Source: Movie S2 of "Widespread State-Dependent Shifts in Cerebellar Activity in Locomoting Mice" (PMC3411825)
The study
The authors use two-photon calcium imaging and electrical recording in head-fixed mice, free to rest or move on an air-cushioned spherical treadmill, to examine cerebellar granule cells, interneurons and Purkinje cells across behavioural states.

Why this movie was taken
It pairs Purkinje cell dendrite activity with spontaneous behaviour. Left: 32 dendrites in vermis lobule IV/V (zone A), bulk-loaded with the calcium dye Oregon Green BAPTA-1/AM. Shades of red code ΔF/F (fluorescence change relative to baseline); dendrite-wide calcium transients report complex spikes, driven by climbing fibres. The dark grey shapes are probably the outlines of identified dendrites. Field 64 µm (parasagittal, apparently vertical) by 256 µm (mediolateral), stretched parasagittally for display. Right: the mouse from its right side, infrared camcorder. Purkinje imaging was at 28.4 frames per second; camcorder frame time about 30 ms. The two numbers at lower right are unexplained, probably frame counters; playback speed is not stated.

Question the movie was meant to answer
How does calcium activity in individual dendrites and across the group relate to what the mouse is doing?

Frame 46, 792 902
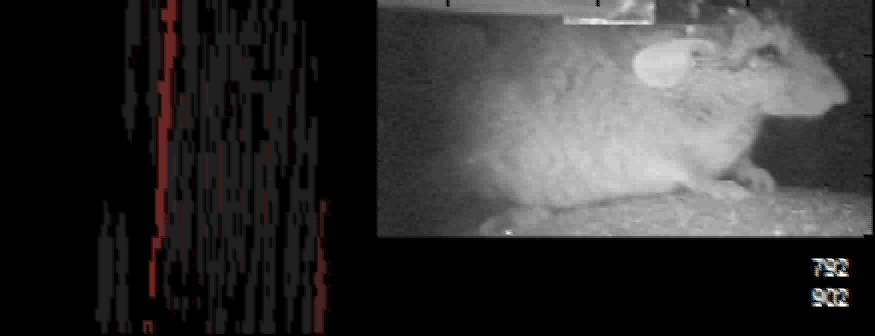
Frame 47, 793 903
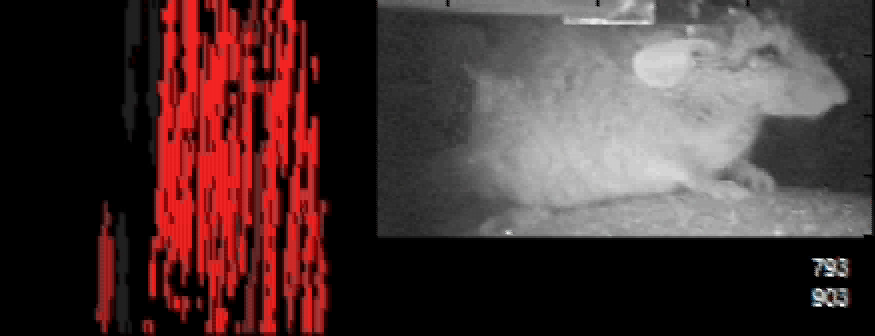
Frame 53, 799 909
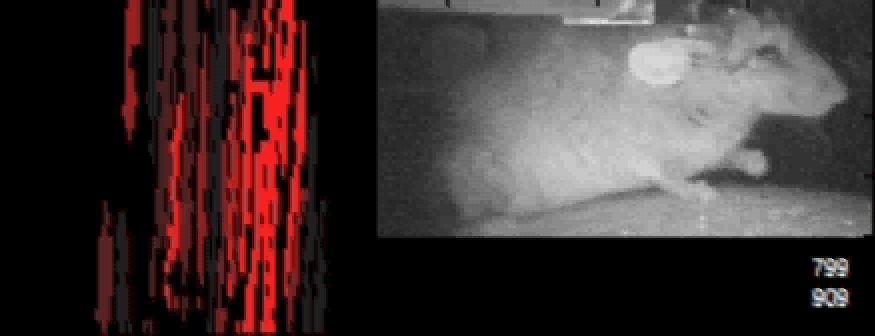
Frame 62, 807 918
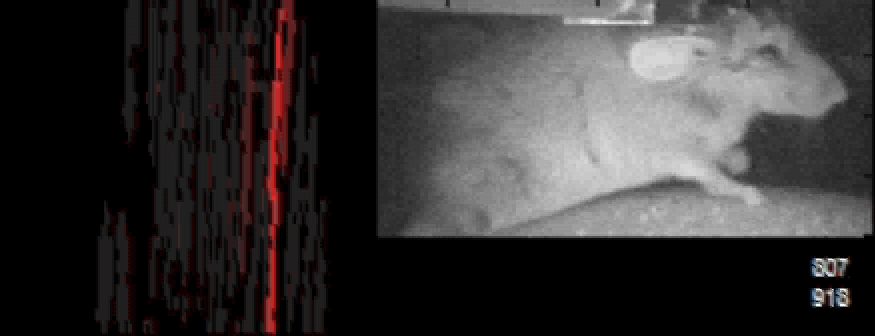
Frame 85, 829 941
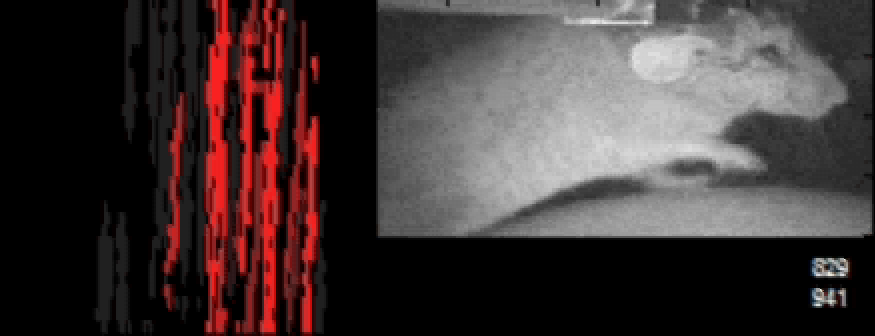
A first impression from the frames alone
A distant dendrite repeatedly fires with the opposite-side group while cells between stay quiet. Seen: at frames 22, 85, 127 and 338 the same lone dendrite lights on an otherwise mostly dark side while the stepped dendrite or its neighbours are lit far across the field. At frame 53 it stands out from its dimming neighbours as the far side rebrightens. Within the broad volley both seem to join between frames 221 and 222. Exceptions: it is alone at 243, dark when the far group fires at 74 and 254, and fires with its own side at 195. Known: synchrony usually falls with mediolateral distance, and one olivary axon branches into several climbing fibres. Inference: a shared olivary neuron or a tightly coupled pair could link separated Purkinje cells, so subgroups may interleave rather than be simple blocks. The notes report only a distance gradient.

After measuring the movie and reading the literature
Distant dendrite pair is not unusually synchronised
A Purkinje cell dendrite that seemed to fire again and again with one far-off partner turns out to be two neighbouring dendrites, and neither fired with that partner significantly more often than chance in this 12-second movie.

What could not be tested comes first: no raw video of this field, no olivary axon tracing and no second Purkinje movie are available. The mechanism is therefore untested; only coincidence can be counted, in one 12-second clip.

A climbing fibre makes a whole Purkinje dendrite flash, so two distant dendrites that always flash together might share an olivary axon. The reader saw one dendrite repeatedly joining a stepped dendrite across the field. I rebuilt 24 of 32 dendrites from the display.

The lone dendrite is two neighbours. D7 is lit at frame 22 with D9 dark; D9 is lit at 85, 127 and 243 with D7 dark. Some listed frames also mislead: at 338 both cells are fading after onsets two frames apart, frame 53 lies in a volley, and at 22 and 127 an own-side neighbour joins one frame later. The events at 82-85 and 127 are real.

Counting every onset, D9 and the stepped dendrite coincide in 9 of 22, with 7.3 expected (p=0.27); without broad volleys, 3 of 14, with 3.6 expected (p=0.78). None of 12 analysis settings passes p<0.05. The same test finds D9 with its own-side neighbour D11 in 12 of 12 settings. D9's lone firing with the far side is also as expected, 8 of 22 against 6.8. Among pairs of similar separation it ranks 31 of 64. This meets the reader's own refutation condition.

Several results lean the other way. The pair's count is above expectation in 11 of 12 settings, and all three D9 onsets with no own-side company include the stepped dendrite. One stricter setting ranks the pair 6 of 64. D9 shows excess firing with the far group overall, sometimes stronger than with its own side. But D10 and D11 show it as well, and D12, lying nearer to the far group, does not. That hint of interleaving is post hoc and uncorrected. A planted link of 80% is always found and one of 50% in about three quarters of runs, but one of 20% is nearly always missed. So a shared axon is very unlikely; weak coupling is not excluded.

The source paper plots the fall of synchrony with distance (Figure 5C) and warns that awake epochs held too few events to judge clusters. Branching anatomy allows shared axons at this scale. Nothing new remains in the claimed pair. I judge it to be selected frames and two merged neighbours on top of ordinary population synchrony.

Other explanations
1. One olivary axon feeding D9 and D22, about 1%. For: local branches of one axon spread over bands 0.1-0.3 mm wide in rats. Against: 9 of 22 D9 onsets have no D22 onset within two frames (38, 132, 135, 139, 160, 193, 243, 319, 354), and an 80% shared link would have been found in 100% of runs. Missed events could lower the observed sharing. Tracing cannot be done here.
2. A weakly coupled pair of olivary cells, about 7%. For: count above expectation in 11 of 12 settings; 3 of 3 strict lone onsets include D22. Against: 0 of 12 settings reach p<0.05; the first half gives 6 of 11 coincidences (3.0 expected), the second 3 of 11 (3.2 expected). A 20% link would be missed in 90-95% of runs, so it is not excluded.
3. Interleaved subgroups, about 8%. For: D9, D10 and D11 tend to exceed chance with the far group, while D12, lying nearer to it, and D5 and D6 do not. Against: found after looking, many uncorrected tests; D9 and D11 are not significant at threshold 10 with the 35% cut; only 8-22 onsets per cell for D9 and D11; behaviour changes during the clip.
4. Shared pixels or leakage between D9 and D22, about 2%. No shared cells. Raw pixels needed to rule out source-separation leakage are not available.
5. Display effects, about 2% as the main cause. Colour bleed and repeated frames exist; luminance traces and removal of repeats leave the listed onsets in place. Thresholding may make weak neighbours look silent.

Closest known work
PMC3411825 (source, opened): nearest. Same: awake lobule IV/V dendrites, synchrony falling with distance but not zero at long range. Differs: pooled averages only. Nothing in the claimed pair remains as new beyond it.
PMC3747314 (opened, passages): control-mouse synchrony falls within about 200 µm, taken as microzone width; knockout mice lose the fall-off. Same distance rule; no individual pairs in the passages read.
PMC3563085 (opened, passages): review of olivary axon branching. Makes a shared axon possible; no activity data for such pairs in the passages read.
PMC10531405 (opened, passages): Crus II in a learning task; synchrony falls separately with geographic and functional distance, and components can mix in single neurons. Closest to the interleaving idea; other lobule, task and much larger sample.
PMC6844646 (not opened, abstract only): modular climbing-fibre signals in Crus II.

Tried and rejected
Red-minus-green clustering mixed neighbours through colour bleed; replaced by luminance on the native grid. A group test crashed and was rerun. The first jitter test let jittered onsets fall into removed volleys, which lowers the expected count; rerun with that corrected, which raised D9-D22 p with all frames from 0.17 to 0.27. The 35% volley cut drops frame 85, so cuts of 45%, 60% and none were also used.
In my first draft I wrote that D9 fires in a lone way more than its neighbours; the proper test does not support that (8 of 22, 6.8 expected, p=0.35). I also said near pairs pass three times as often as far pairs: 48% against 15% with all frames, but with volleys out only 13% of near and 1% of far pairs pass, so power there is limited.
Not possible here: olivary axon tracing, raw pixels of this field, a second Purkinje recording.

